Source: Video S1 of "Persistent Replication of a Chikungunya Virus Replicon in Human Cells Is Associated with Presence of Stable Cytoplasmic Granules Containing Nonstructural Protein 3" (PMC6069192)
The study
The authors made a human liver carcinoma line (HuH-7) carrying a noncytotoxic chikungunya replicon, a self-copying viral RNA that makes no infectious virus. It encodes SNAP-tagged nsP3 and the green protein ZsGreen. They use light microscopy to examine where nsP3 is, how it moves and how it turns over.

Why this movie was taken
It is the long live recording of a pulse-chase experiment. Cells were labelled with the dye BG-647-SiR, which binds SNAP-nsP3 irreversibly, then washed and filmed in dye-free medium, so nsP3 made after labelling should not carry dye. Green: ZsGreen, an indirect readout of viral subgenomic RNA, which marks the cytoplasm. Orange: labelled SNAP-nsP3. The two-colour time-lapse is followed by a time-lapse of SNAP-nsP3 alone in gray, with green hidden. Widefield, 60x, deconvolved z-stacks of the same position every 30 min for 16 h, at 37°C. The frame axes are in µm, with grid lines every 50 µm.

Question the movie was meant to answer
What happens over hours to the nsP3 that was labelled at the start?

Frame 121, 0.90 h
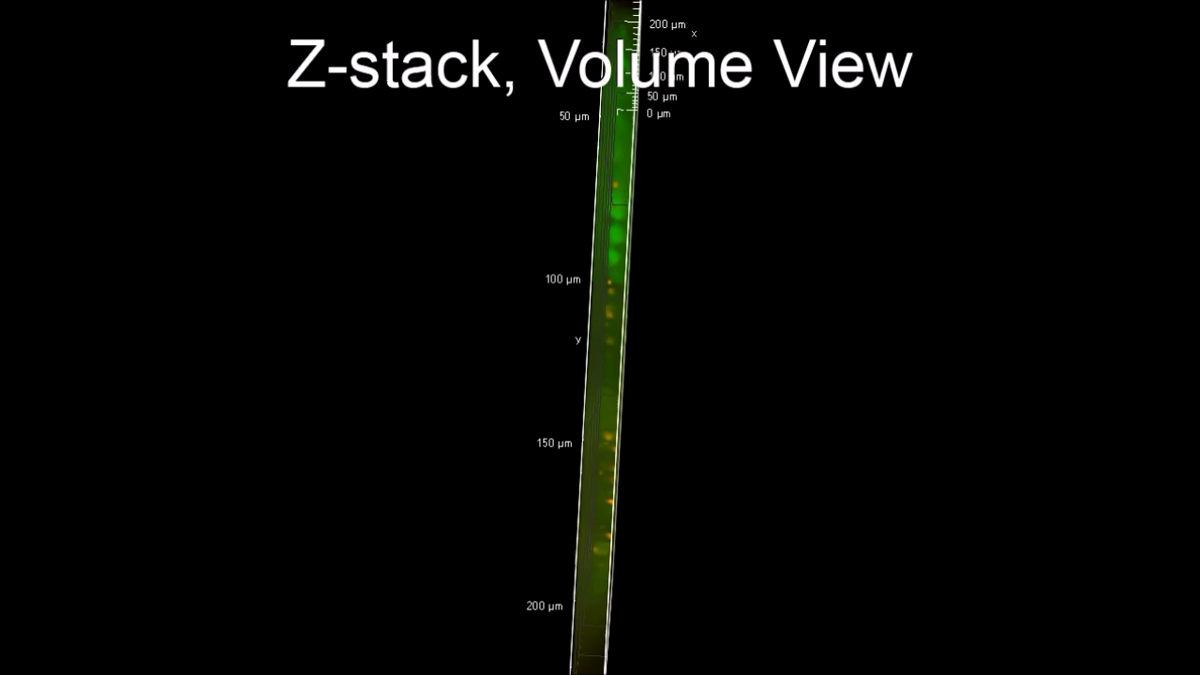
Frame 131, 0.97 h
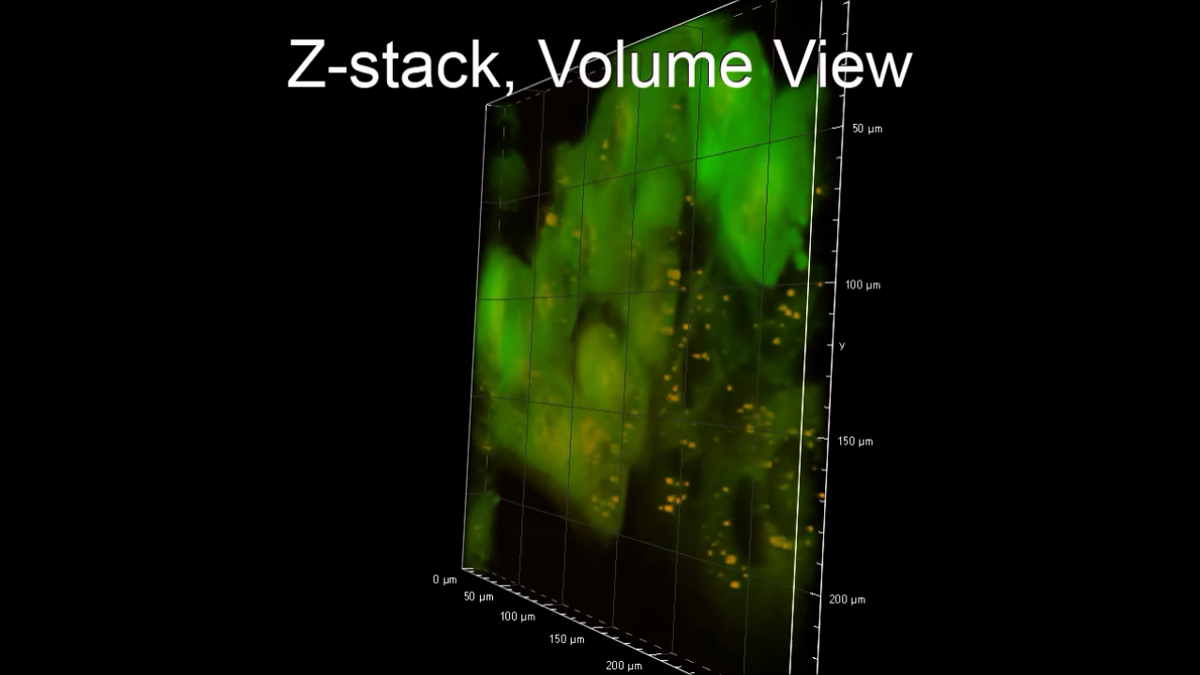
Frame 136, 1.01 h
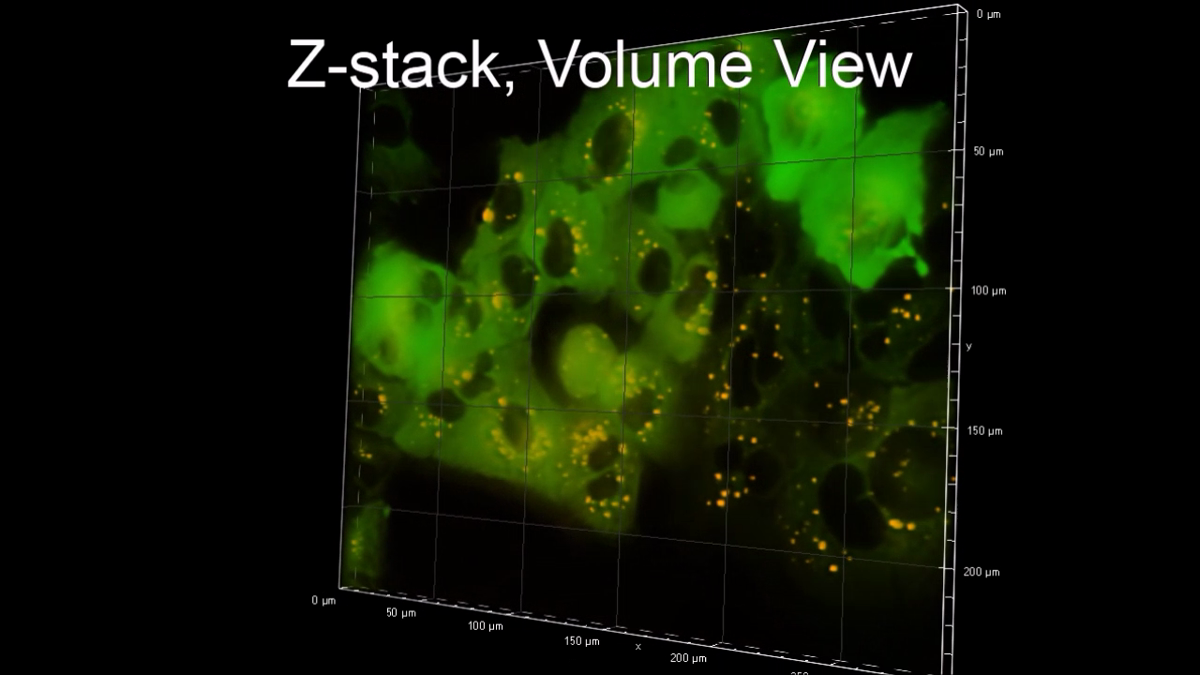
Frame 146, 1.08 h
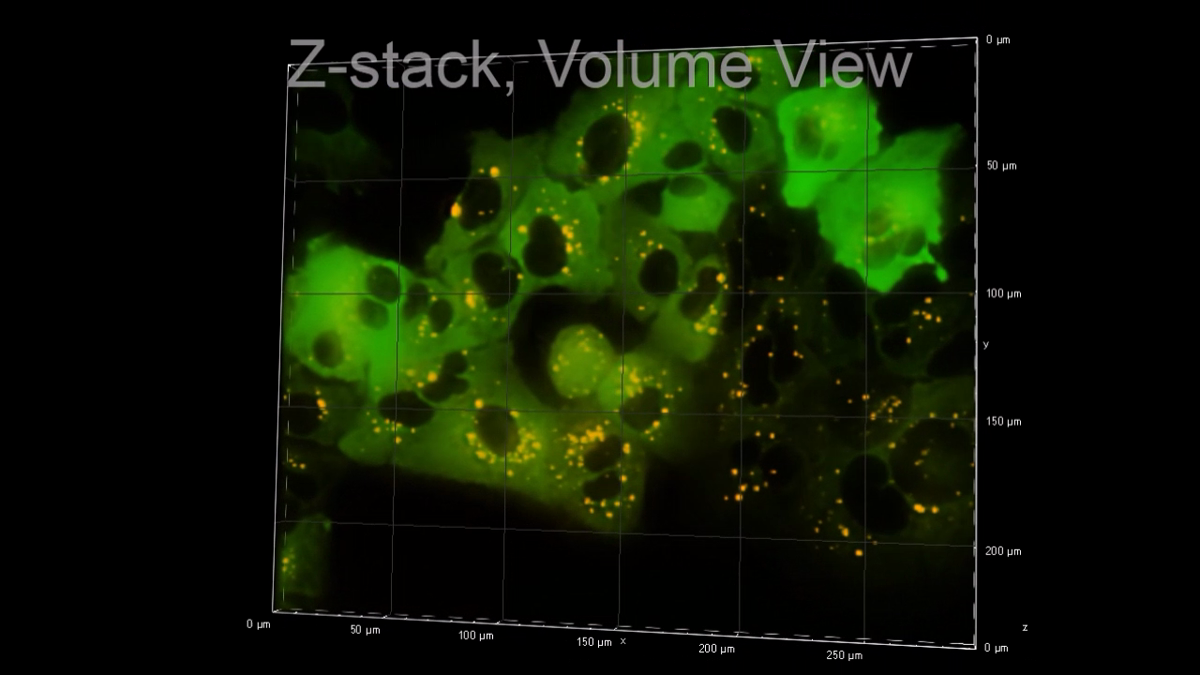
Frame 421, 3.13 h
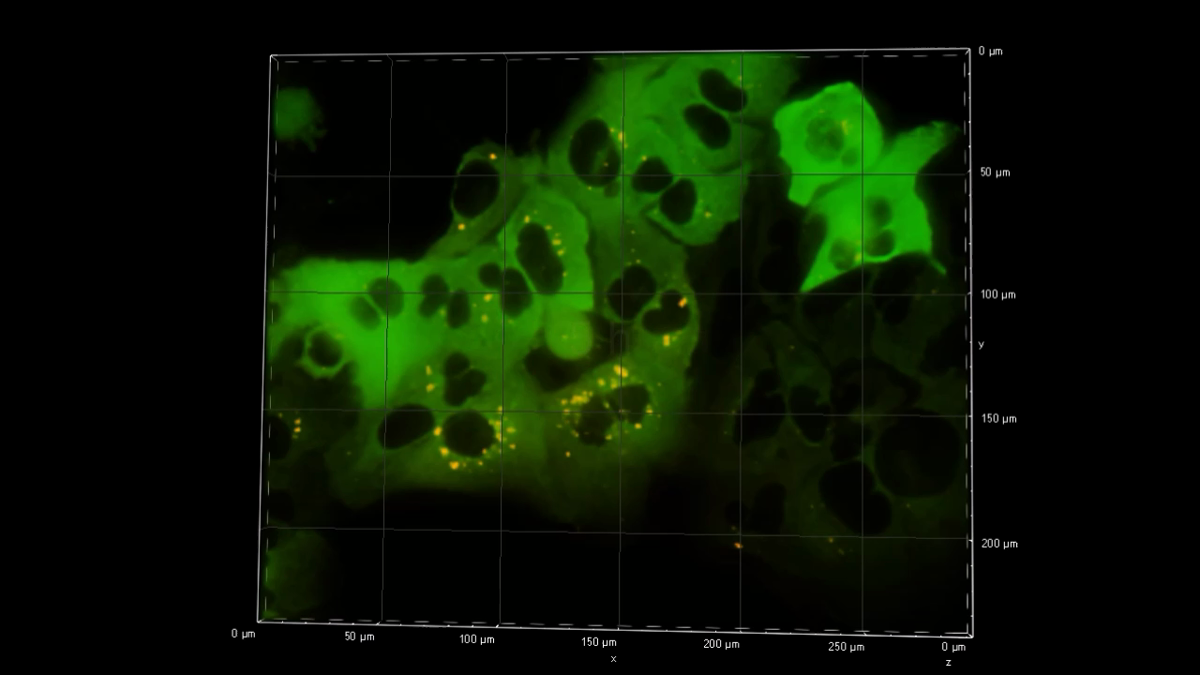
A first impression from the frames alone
Old nsP3 empties from low-ZsGreen cells within hours, while ZsGreen-positive neighbours keep theirs. Seen: between about 1 and 5 h on the movie clock, the low-ZsGreen cells go from many small scattered granules to almost none, while perinuclear clusters in central cells stay discrete. The gray replay repeats this (frames 1287-1409). Illumination is shared, so bleaching alone cannot explain it. ZsGreen in the emptied cells stays dim but does not vanish. Inference: nsP3 turnover may be a property of the cell or of replicon state. These cells could be degrading nsP3 quickly, exchanging it quickly with new dark nsP3, losing the replicon, or holding a different granule class such as replication sites. Their dim granules also cross the display threshold sooner, which exaggerates the contrast.

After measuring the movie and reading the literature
Some replicon cells lose old nsP3 granules fast
In one recording of cells carrying a chikungunya replicon, all five measured dim-green cells in one patch and two of twelve sampled brighter cells lost nearly all their dye-labelled viral nsP3 within about 3 to 4 hours, while one other dim cell and most bright cells kept theirs for many hours; why is untested.

Four controls this claim needs cannot be run on the movie: bleaching without chase, live-labelled naive cells, a second dye for new nsP3, and a second field. What follows is therefore about what was lost, not why.

The movie asks how long nsP3 labelled at the start survives. The paper's answer is that granules can be followed for 16 h. That fits many cells here, but not all. In the dim-green flank, labelled nsP3 falls to 0.18 of its start by 2 h and 0.03 by 4 h, and all five measured flank cells kept 0.27 or less at 2.5 h. Colony regions have apparent half-times of 1.8 to 6.3 h against 0.75 h in the flank. The first reader's observation is confirmed.

Display limits exaggerate the contrast but do not make it. Among isolated granules of similar starting brightness, 0 of 17 in the flank and 8 of 12 in green cells were alive at 2 h. The dimmest granules, however, did not differ at 1 h (5 of 11 against 3 of 9), and some mid-colony granules faded as fast as the flank's. Flank ZsGreen stayed sharp, so focus is not the cause.

The link to ZsGreen is weak. Two green cells emptied by 3 h, to 0.07 and 0.02 of start, while a dim left-edge cell kept bright granules to the end. Counting that dim cell weakens the dim-versus-green difference to p = 0.048. Over 17 cells starting ZsGreen did not predict retention (rho 0.36, p = 0.16), whereas the starting amount of nsP3 did (rho 0.53, p = 0.03). Six of the eight cells with least nsP3 emptied.

The best reading is that nsP3 turnover depends on cell state or granule class, fastest where granules are few or small. That is inferred. Degradation, disassembly and replacement by unlabelled nsP3 look the same with one dye; FRAP was static, but for only half a minute. Washout of nonspecific dye remains possible.

The paper prints this field in Fig. 5B, where the thinning is visible but unremarked. The laboratory's 2017 paper already sorted fixed cells into 'old nsP3 high' and 'low' after 18 h and named unequal turnover as one explanation. New here is only the time course within the same cells, in persistent replication, from one field. The other movies are too short to repeat it.

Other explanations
1. DISPLAY THRESHOLD/CLIPPING. For: flank granules start dimmer (median peak 49 vs 109), colony peaks clip at 255, and the dimmest isolated granules did not differ at 1 h. Against: peak 40-170 comparison, unclipped comparison, threshold test. Exaggerates the look; sole cause about 0.1.
2. BLEACHING. For: all granules fade and no bleaching control was found in passages read. Against: adjacent cells under shared light differ several-fold. Sole cause about 0.03.
3. FOCUS/Z-DRIFT. Against: flank ZsGreen stays sharp. About 0.03.
4. NONSPECIFIC DYE leaving endolysosomes. For: small puncta, early loss, no live-labelled naive control for this dye found. Against: no evident SNAP puncta in ZsGreen-negative cells in Fig. 8G (fixed, weak test); low background in an untagged replicon with another dye; two green cells behave likewise. About 0.17.
5. EXCHANGE WITH DARK nsP3 over hours. For: new nsP3 enters granules (Fig. 5D). Against: FRAP static, but only for about 30 s. Subcase of turnover.
6. REPLICON LOSS. For: ZsGreen-negative cells arise without puromycin. ZsGreen persistence does not exclude it, since the protein is expected to be long-lived. Subcase.
7. GRANULE SIZE ALONE. For: starting signal predicts retention; brightest flank granules last longer; mid-colony dim granules fade fast. Against: size-matched isolated granules differ. Cannot be excluded.

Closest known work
PMC5515888 (opened; same laboratory, 2017) is nearest: transient SNAP-nsP3 replicon in HuH-7, fixed after an 18 h chase, cells classed 'Old nsP3: High' or 'Low', with unequal turnover between cells named as one explanation. Same: cell-to-cell difference in retained labelled nsP3. Different: fixed endpoint, starting level unknown, another dye, transient transfection, no ZsGreen comparison. What is left as new is modest: a within-cell time course in stable replicon cells, showing loss within 3-4 h beside retention for hours.
PMC6069192 (source, opened): stable granules, static FRAP, new nsP3 in granules.
PMC3242765 (not opened; abstract opening only): stable CHIKV replicon line.
Searches returned no per-cell nsP3 decay series in titles and openings.

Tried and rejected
- Nearest-neighbour tracking dropped: false links 0.19-0.32 per step.
- Flow tracking of all granules not relied on: displaced controls scored 0.5-0.55 in the colony. Isolated granules were used instead; some colony values rise with time, so some re-matching remains.
- Scaling colony frames by the flank's decay left 0.16-0.26 vs 0.67 observed at 2 h; assumes modest clipping, supportive only.
- Sharpness including granules fell as granules vanished; replaced by a masked measure.
- Fixed circle on the left-edge cell (half-time 2.2 h then an unusable 91 h) drifts off the cell; it read 0.40 at 3 h, lower than the moving circle's 0.78 at 2.5 h. Retention to the end rests on the moving circle and pictures.
- Earlier 18-cell correlations (ZsGreen rho 0.30, p = 0.23; ZsGreen change at 7 h rho 0.41, p = 0.09) included an edge cell with almost no signal; removed in a check.
- ZsGreen as predictor tested and not supported. Burned-in labels used for time; good to about 0.5 h.

